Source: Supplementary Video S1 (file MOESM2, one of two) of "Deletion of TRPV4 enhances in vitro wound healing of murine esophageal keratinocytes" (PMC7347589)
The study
The authors culture primary keratinocytes from the esophagus of wild-type mice and of mice lacking TRPV4, a calcium-permeable cation channel, and test whether the channel affects how the cells cover a cell-free gap.

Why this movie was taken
It is the time-lapse part of the basic wild-type versus knockout comparison. Cells were grown to confluence in a 2-well culture insert; lifting the insert left a gap of about 500 µm with a cell layer on each side, without scratching. This file is one culture, untreated as far as stated. It is probably wild type, judging by file order (the caption names wild type first), but no label confirms the genotype. Single panel, greyscale transmitted light, no fluorescent marker. The printed clock runs from 5 s to 3 days (72 h). The paper says one image every 15 min, but 145 frames over 72 h means about 30 min per frame. Printed scale bar 300 µm (the caption says 200 µm).

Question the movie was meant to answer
What do the cells at the edges and behind them do over three days, and does the width of the gap change, and if so how much?

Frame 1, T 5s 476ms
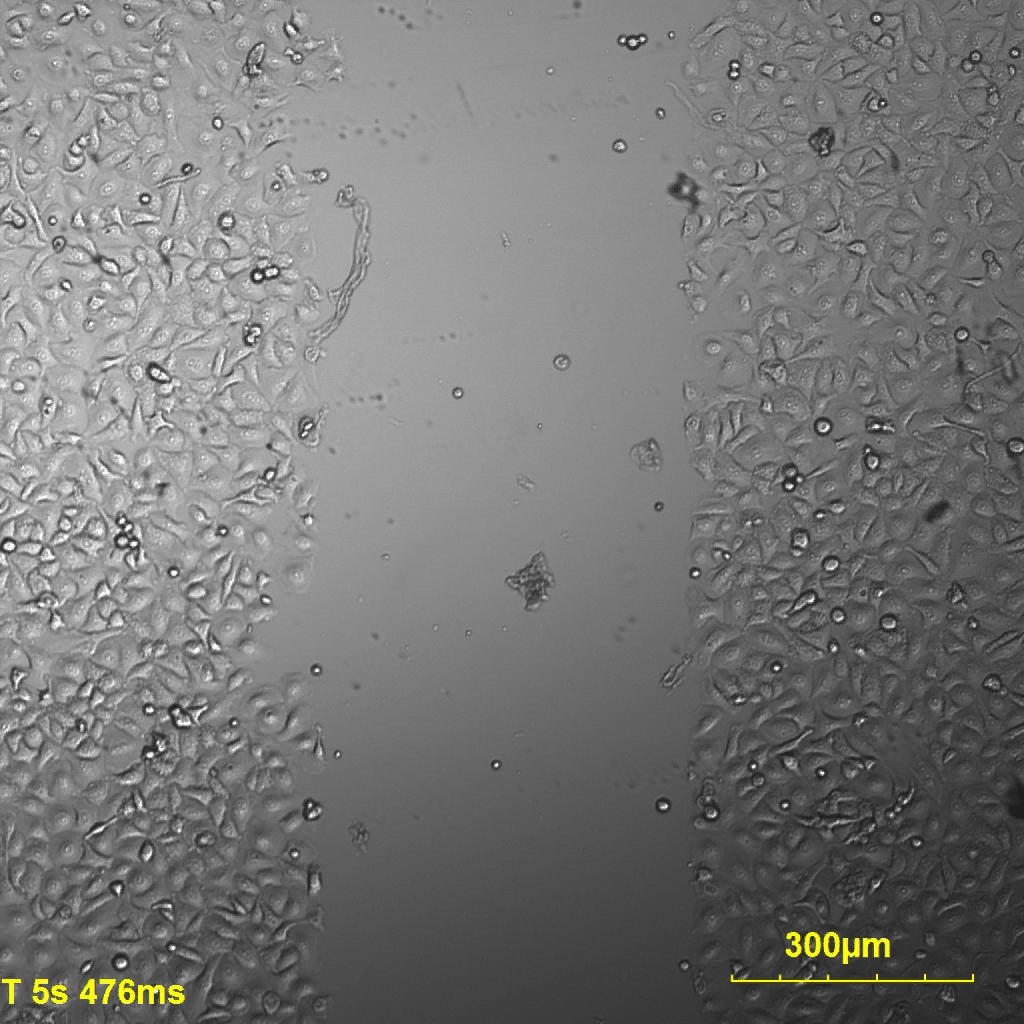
Esophageal keratinocytes are the basal, proliferating cells of a stratified squamous lining; here they grow as a sheet on plastic, where cell-cell junctions and matrix adhesions hold them in place. In other epithelia, cells that lose neighbours on one side extend Rac-driven lamellipodia into the free space, while followers are pulled along through cadherin contacts and division replenishes the sheet. TRPV4 lets calcium in and could influence adhesion, actin contractility or proliferation, so the experiment asks whether the channel speeds or slows this covering; this single, probably wild-type culture can show only the behaviour, not the channel's part in it.

The sheets have just been released. Both are nearly confluent mosaics of polygonal and spindle-shaped cells with visible nuclei and nucleoli, and both end along almost straight borders left by the insert wall, about 470 µm apart by the printed bar, which fits the stated 500 µm. Edge cells show no broad lamellipodia and no leader cells, so migration has not visibly begun. Because the insert was lifted, few cells should have been torn, although a loose strand at one margin suggests some were peeled off. Round, refractile cells on the sheets are probably dead or detaching, though some may be in mitosis.

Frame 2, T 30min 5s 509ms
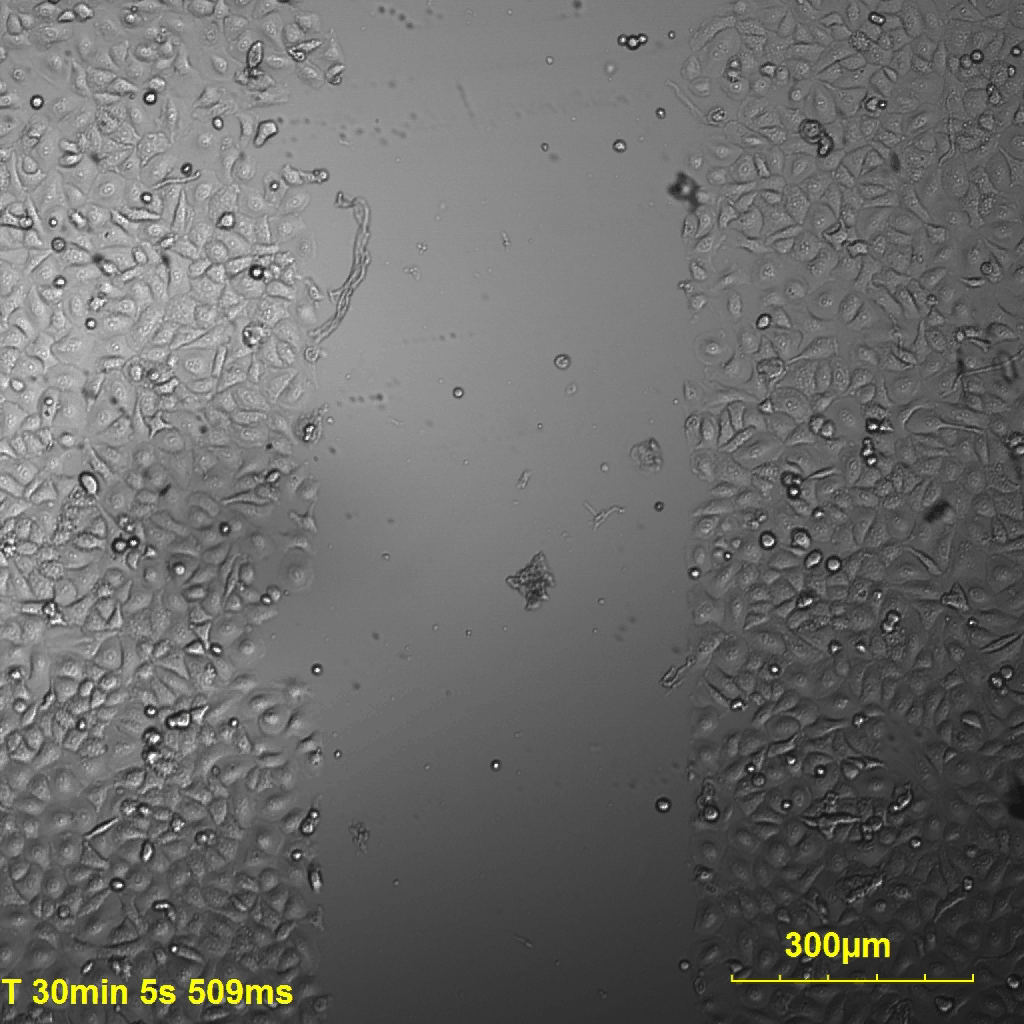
The sheets have not yet begun to close the gap. Both borders lie where they were, still about 470 µm apart, and no edge cell has pushed a broad lamellipodium into the free space. In other epithelia, edge cells often need tens of minutes to hours after losing their neighbours to polarise and build new adhesions, so this pause probably reflects that lag. One half hour is too short to show whether these cells are slow.

The cells are not idle, though. Behind the edge, keratinocytes have changed outline and shifted slightly against one another without net movement toward the gap, and one small edge cell now has short, pointed processes. So contacts within the sheet are being remodelled before any directed advance.

Division is already under way. Several rows deep in the sheet facing the loose strand, a smooth sphere has become two rounded cells pressed side by side, and a touching pair nearer that margin has begun to flatten. Other round, refractile cells have moved, vanished or newly appeared, and a few cells look granular or blebbed; those are probably dying or loosely attached.

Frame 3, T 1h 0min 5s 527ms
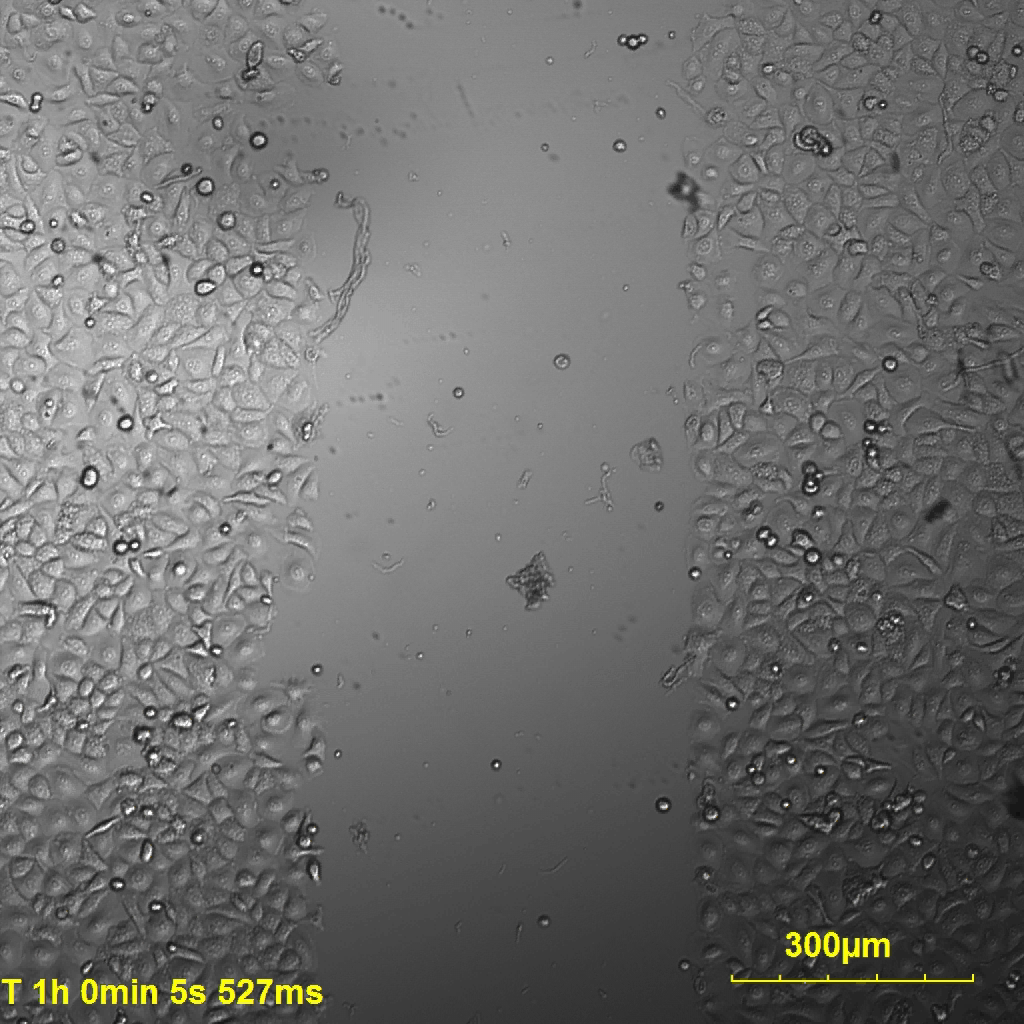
The two sheets are still in the lag before closure: their borders remain about 470 µm apart, and no cell has crossed the insert line with a broad lamellipodium. What has changed is local spreading at the edge. The small edge cell that had short, pointed processes now sits among flatter, wedge-shaped neighbours whose outer sides end along the old border, and cells have filled some of the thin spots just behind it. The edge cells are probably enlarging their adhesions on surface already within the sheet before they build new ones beyond it.

Individual cells also change their attachment. One irregular, refractile cell near the margin has become a smooth sphere, and a raised granular cell has apparently flattened back into the layer. In the facing sheet, a sphere seen at 30 min is now two lens-shaped cells side by side, and another is a touching pair, so some of this rounding is mitosis; the new sphere near the margin could be entering division or detaching. None of this yet amounts to collective movement toward the gap.

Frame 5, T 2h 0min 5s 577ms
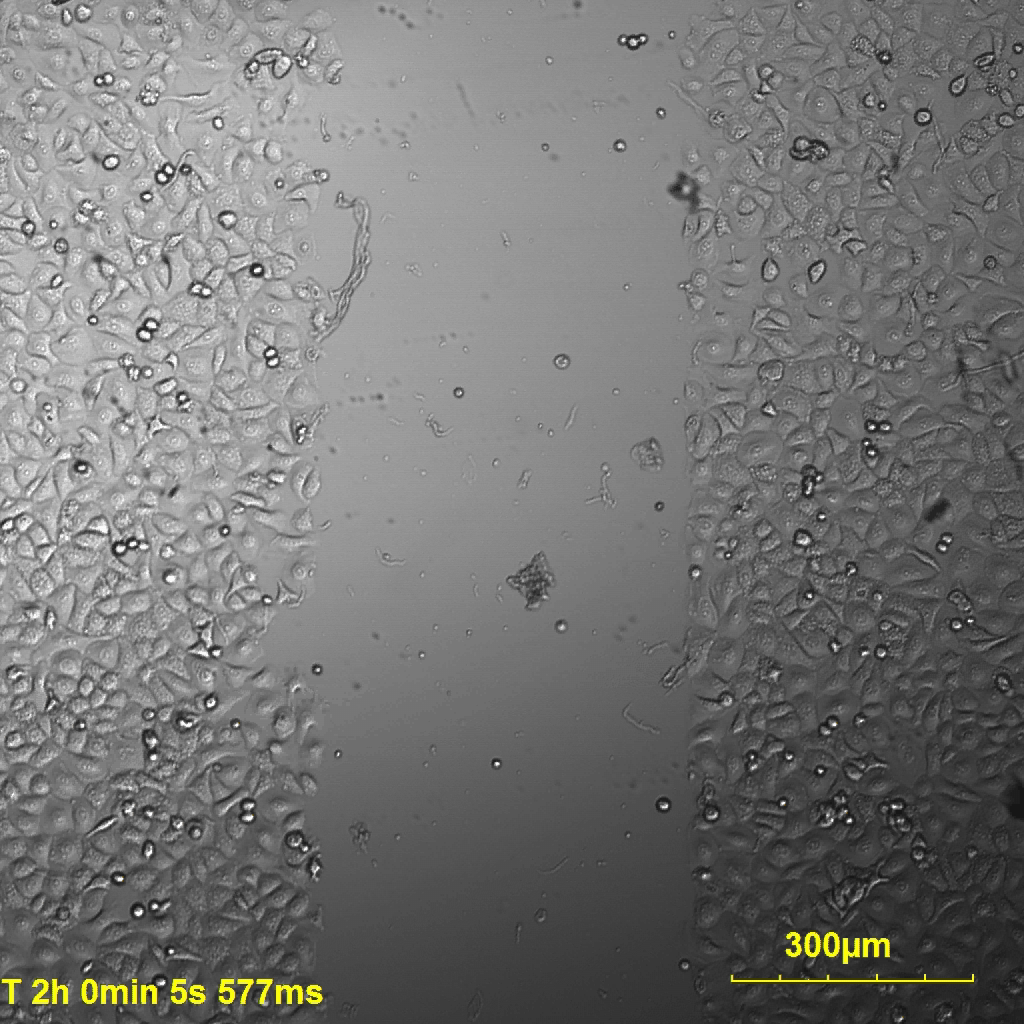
Keratinocytes keep dividing, now also close to the free edge. A smooth sphere several cells behind one edge became a touching pair by 1 h 30 min, and the two daughters had begun to flatten back into the layer by 2 h. Deeper in the same sheet, at least two other single spheres became doublets by 2 h. Other round, refractile cells stay single or granular and may be dying.

Cells entering mitosis generally dismantle most matrix adhesions [PMC9106588] and contract their actomyosin cortex to round up [PMC4696517], then respread after cytokinesis. These cells were probably already cycling before release, since two hours is too short to bring resting cells through S phase.

Division has not yet closed the gap. Some edge cells have changed shape, but both borders remain near the insert line, about 460 µm apart, unchanged within measurement error.

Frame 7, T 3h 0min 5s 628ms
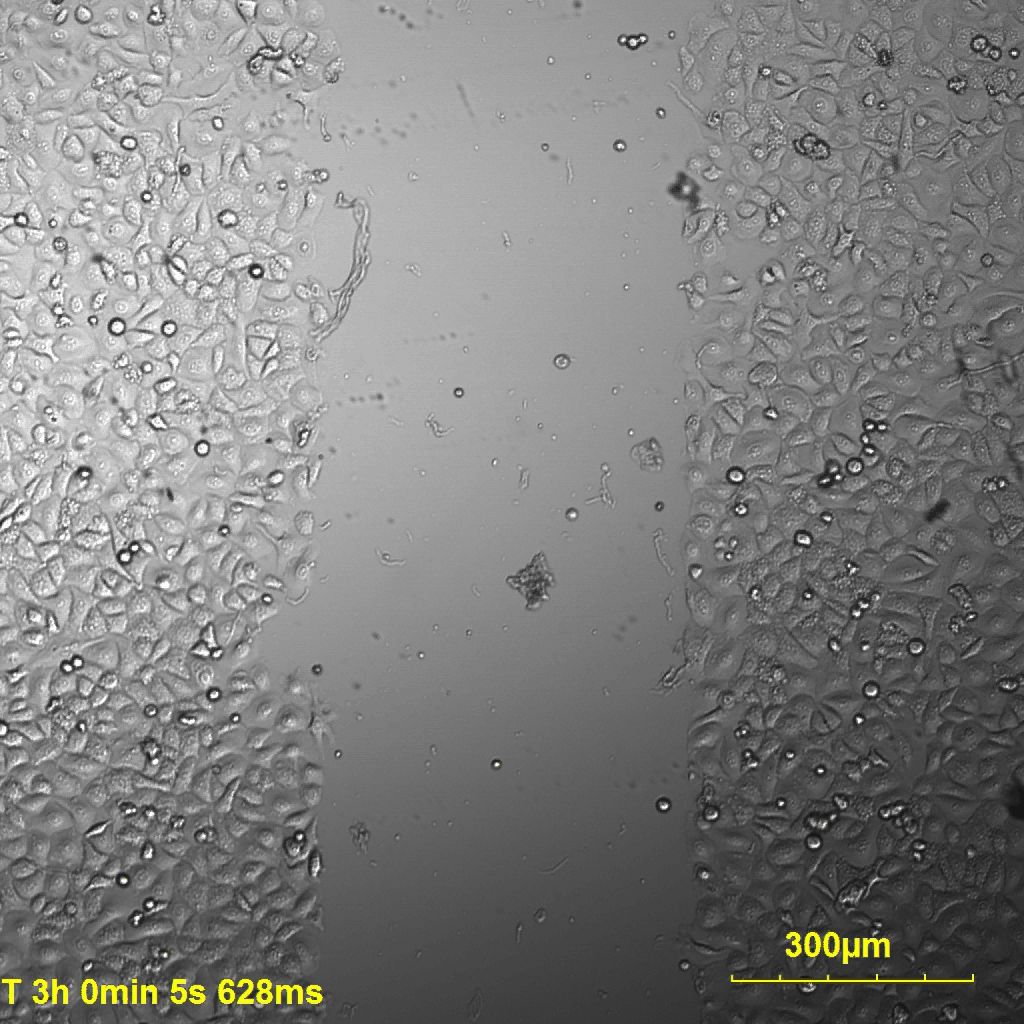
Keratinocytes keep completing divisions while the edges stay in lag. About five cell rows behind one edge, a sphere pair seen at 2 h had started to flatten by 2 h 30 min and by 3 h was two angular cells meeting along a straight, sharp contact. Deeper in that sheet, another pair flattened over the same hour, and an elongated cell rounded into an oval by 2 h 30 min, then became two narrow cells side by side by 3 h. Rounding, division and respreading can thus fit within about an hour, so daughters quickly regain matrix adhesions and neighbour contacts. New single spheres suggest others are entering mitosis, though some may be dying.

This adds cells but not yet area: the borders remain about 455 µm apart, unchanged within error. One edge cell has thin, pointed processes at the old insert line, probably exploratory, but no broad lamellipodium or leader cell has formed. The new cells are probably being accommodated by tighter packing behind the margin.

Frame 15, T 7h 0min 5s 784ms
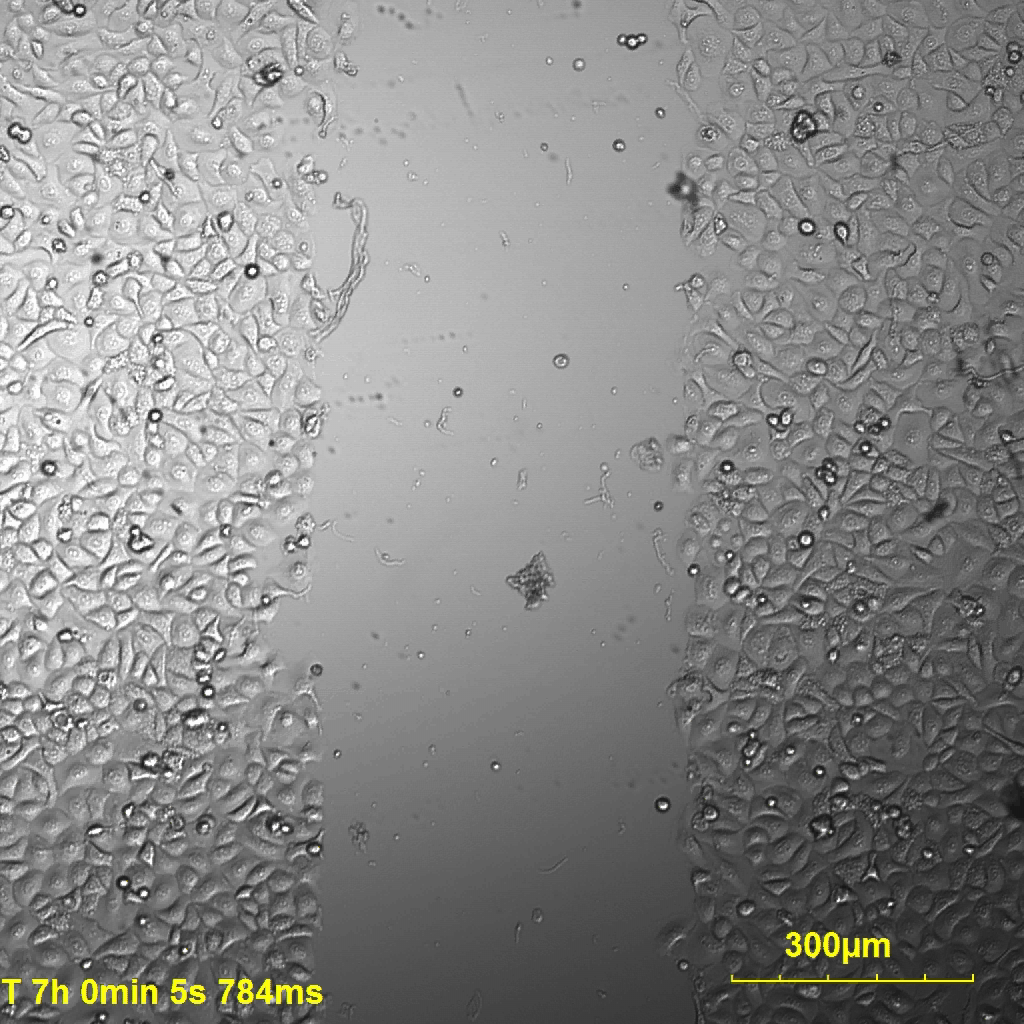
Seven hours after release, the sheets are still adding and rearranging cells more than advancing. Several rows behind one edge, a sphere seen at 3 h had split into a doublet by 3 h 30 min and flattened by 4 h 30 min. Nearer that margin, another sphere at 5 h was a doublet by 5 h 30 min, and its daughters had probably rejoined the layer by 6 h 30 min.

The first outward steps are small and local: a few edge cells on both sides now reach roughly 20 µm past the old line, one as a thin, flat skirt. The cell with pointed processes lost most of them and now ends in a smoother border. The notch in one sheet persists, and the gap is still about 450 µm, within error of the start.

So crowding from division has not yet pushed the margins out. Edge cells are probably limited by strong contacts behind them or by insert-covered plastic lacking keratinocyte-deposited laminin; the movie cannot tell which.

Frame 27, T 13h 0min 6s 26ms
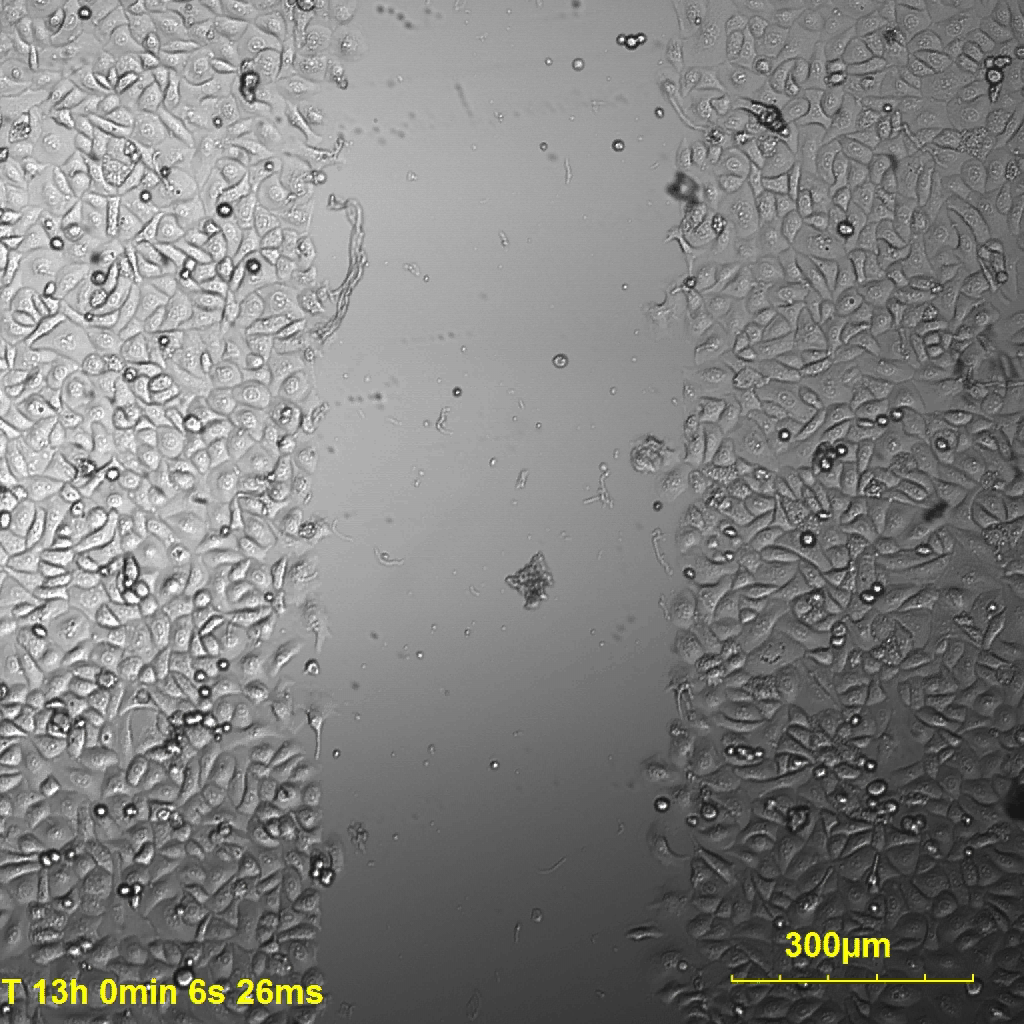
The edge keratinocytes have begun to move outward, but only in places. Low on the facing sheet, opposite the margin with the notch, several flat or spindle-shaped cells now lie roughly 25-75 µm beyond the old line; the furthest, a spindle, narrows the gap there to about 380 µm. Elsewhere it stays near 450 µm. Farther up that margin one cell sends out thin processes, and just below it a flat cell that had spread over the border by 11 h now reaches about 50 µm out, while most of the opposite border still ends at the insert line.

The notch is the exception on that side: cells have largely filled it up to the old line. This modestly favours the idea that plastic within the former cell area, already conditioned with matrix, is easier to occupy, although a concave edge may also close through actomyosin tension or pushing by neighbours.

Behind the edge, division probably continues: one cell rounded by 12 h, with a line across its middle, and was no longer round at 13 h. Neighbours keep changing shape and position, but crowding has not yet produced a coordinated advance.

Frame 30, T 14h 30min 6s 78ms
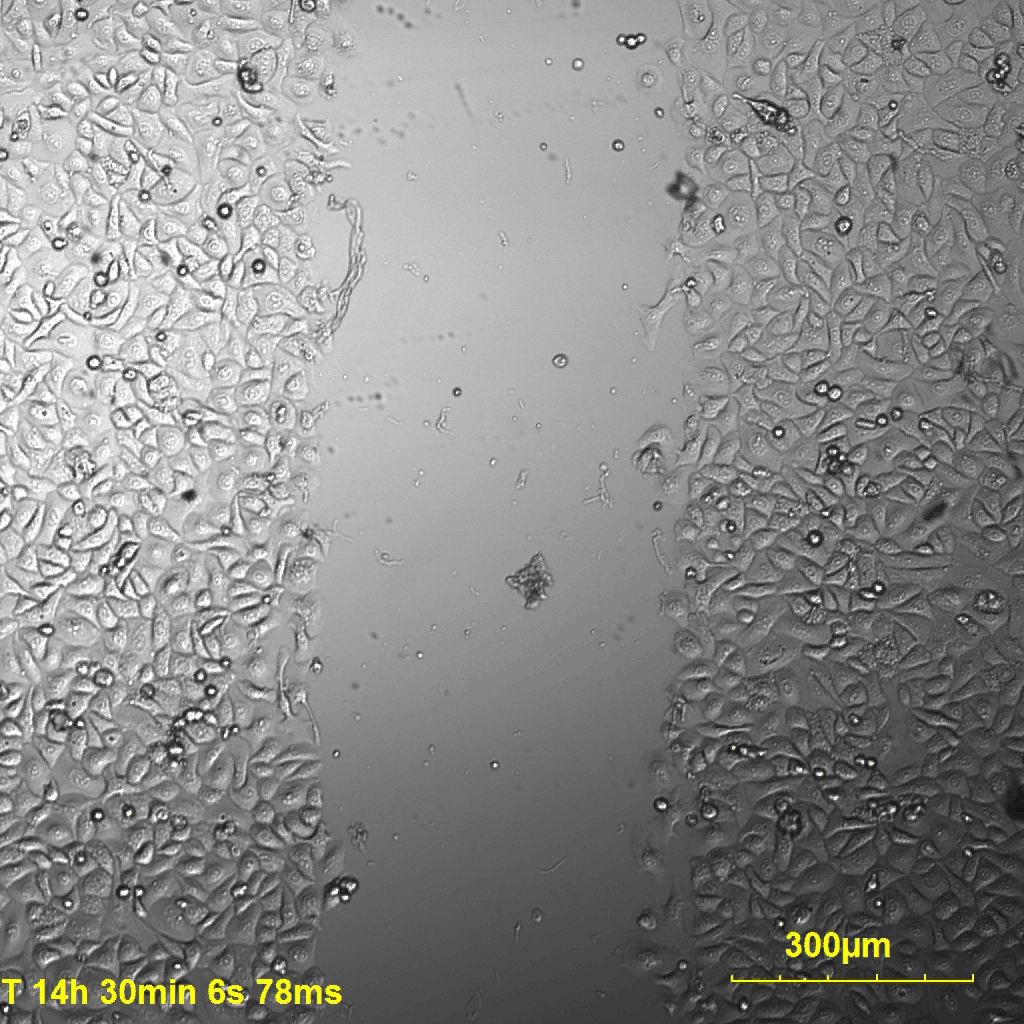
The facing sheet's edge cells are now testing the free plastic with broader protrusions, not just thin processes. Partway up that margin, the flat cell already beyond the border has drawn its outline into a sharp-edged fan by 14 h, about 60 µm past the old line and still tethered by a narrow stalk; its neighbour has meanwhile shortened its thin processes. The fan shape fits a Rac-driven lamellipodium pulling against rear contacts, though no neighbours have followed, so it is not yet leading a group. Farther up, a cell that had sat at the end of a thin strand on the margin let go by 14 h and lies flat, with a clear nucleus, about 20 µm farther out, so it came from the edge.

The advance remains uneven and reversible: the spindle that had gone furthest low on that margin rounded up by 14 h. The gap is about 400 µm low in the field and about 430-450 µm elsewhere. The opposite border has barely moved; the refractile clump that shifted outward there looks loosely attached.

Turnover probably continues: a round doublet now sits several rows behind the facing edge, likely a division, though its parent cell cannot be traced.

